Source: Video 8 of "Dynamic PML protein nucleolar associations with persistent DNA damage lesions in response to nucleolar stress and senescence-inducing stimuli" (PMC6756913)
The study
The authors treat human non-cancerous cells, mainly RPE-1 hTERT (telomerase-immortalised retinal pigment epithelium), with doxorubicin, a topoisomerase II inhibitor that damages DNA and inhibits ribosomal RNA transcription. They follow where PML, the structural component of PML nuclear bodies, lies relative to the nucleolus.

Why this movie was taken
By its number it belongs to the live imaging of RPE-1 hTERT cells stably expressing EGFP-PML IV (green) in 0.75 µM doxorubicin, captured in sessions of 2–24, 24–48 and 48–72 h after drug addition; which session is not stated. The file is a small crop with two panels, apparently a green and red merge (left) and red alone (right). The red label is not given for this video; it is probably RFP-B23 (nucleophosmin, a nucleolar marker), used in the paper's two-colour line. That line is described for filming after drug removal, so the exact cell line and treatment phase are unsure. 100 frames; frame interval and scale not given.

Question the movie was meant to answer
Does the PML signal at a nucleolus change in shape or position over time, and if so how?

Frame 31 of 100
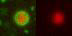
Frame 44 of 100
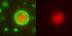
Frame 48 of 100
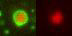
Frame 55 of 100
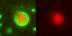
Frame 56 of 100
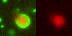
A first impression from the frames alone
The shell opens when its PML signal is near its highest, after a long stable phase. Seen: the closed rim brightens progressively at almost constant diameter over about 54 frames, then one sector thins at frame 55, gaps at 56, and the shell becomes a thick cup by about 60. Visible loss of PML follows the opening and does not precede it. Simple dissolution by slow PML depletion would predict a dimming shell first. Inference: a denser, more self-associated coat may build cohesion or tension until it ruptures and recoils, or a local anchor or SUMO-dependent contact is lost and the coat then retracts. General reporter accumulation could explain part of the brightening, because nucleoplasm also brightens.

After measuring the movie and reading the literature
PML shell opens without dimming first
In one cell, a closed shell of PML protein around a nucleolar core opens on one side and shrinks to a cap without dimming first, but its earlier brightening largely follows that of the whole nucleus, so it is not evidence that a denser coat bursts.

Limits first: this is one shell, in one cell and one plane. Volume data, laser cutting and SUMO perturbation, which the mechanism needs, cannot be obtained here.

A round PML shell around a B23-positive core stays closed for 53 frames, thins at its upper left at frame 54, has a clear gap at 55-56, and contracts into a thick cup on the opposite side while the core persists. The first reader saw this correctly. By tracked mask and by fixed apertures of three sizes, PML in the object does not fall before frame 54 and then drops to about 37% by frames 66-75. Slow depletion before opening is not seen.

The brightening does not carry the proposed meaning. From frames 11-20 to 48-54, mean shell signal rises 1.46-fold, nucleoplasm 1.54-fold, the red core 1.43-fold and separate PML bodies about 1.34-fold. Mean shell/nucleoplasm has no trend over frames 1-54 or 31-54. Both colours rise together, as with reporter accumulation or a change in cell shape or focus, which I cannot separate. The shell is also on a plateau for its last seven frames. Some measurements lean the other way: total shell signal rises 15% more than nucleoplasm, or 29% from a later baseline, and the shell gains about 9% on PML bodies. A display offset of 10 counts removes most of the total's excess, but the true offset is unknown. Modest enrichment or an absolute threshold is not excluded.

In s011, the one other movie opened in which a closed PML circle opens, there is no prior brightening. That circle draws out a tongue and does not strip, so it shows only that brightening is not needed for another kind of opening.

The gap coincides with a small shift of the nucleus at frames 54-56. Shifts at frames 9, 11, 16 and 41 did not open the shell, but movement as a trigger remains untested.

The event is already in the paper. Figure 5E, 'stripping off PML with persistence of B23', matches this movie at every third frame from 46 to 97. It is a PML nucleolus-derived structure filmed from 27.8 h after drug removal at about 5 min per frame; the file numbered Video 8 is the text's Video 15. The authors count this fate in 14% of such structures, and Figure 3 and Supplementary Figure 6 show closed shells in three dimensions. They plot no intensity.

What is left is small: in 1 of 1 measured shells, stripping starts as a local opening without measurable earlier PML loss. The cause is untested. Volumetric traces of the other stripping events in Supplementary Figure 7B would decide whether it is general.

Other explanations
1. Dense coat builds tension and ruptures: about 7%. For: signal near its maximum at opening, rapid contraction, possible small enrichment. Against: plateau for seven frames, no trend in mean ratio. s011 opens without brightening but is another kind of opening. Needed tests, laser cutting, volume data and SUMO perturbation, cannot be run.
2. Slow depletion before opening: about 3%. Against: no fall to frame 54 by mask or fixed aperture.
3. An open bowl turning into side view: about 5%. For: field shift of about (3, 2) px at frames 54-56. Against: signal falls to about 37% by frames 66-75. A small out-of-plane gap beforehand is not excluded.
4. Nuclear movement triggers opening: about 15%, compatible with the best explanation. For: the coincidence. Against: field shifts of 2-3 px at frames 9, 11, 16 and 41 did not open it, though the estimates are coarse. n = 1.
5. Loss of a local anchor, SUMO contact or repaired DNA lesion: compatible, untested.

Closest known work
PMC6756913 (opened; source): same object and event, named, shown and counted; it has no intensity time course and no statement on whether PML falls before opening. That is all that is left as new, for one shell.
PMC11466457 (passages opened): same group; same structural classes, topological stress and rDNA damage, and inducing PML expression alone is insufficient to form them. The passages read have no shell-opening dynamics.
PMC5040479 (not opened): dewetting of a film into a drop, a physical analogy only.

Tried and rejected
Density-driven opening: unsupported, not disproved. Saturation or repeated frames: rejected before opening. Nuclear movement as sufficient cause: unsupported; frame 64, cited in my first draft, is after opening and is no control, so it was dropped. Fixed-centre radial profile gave undefined values in some frames and was replaced. Searches found no shell-opening study. Figure 5D's movie was not located; all five openings were used.

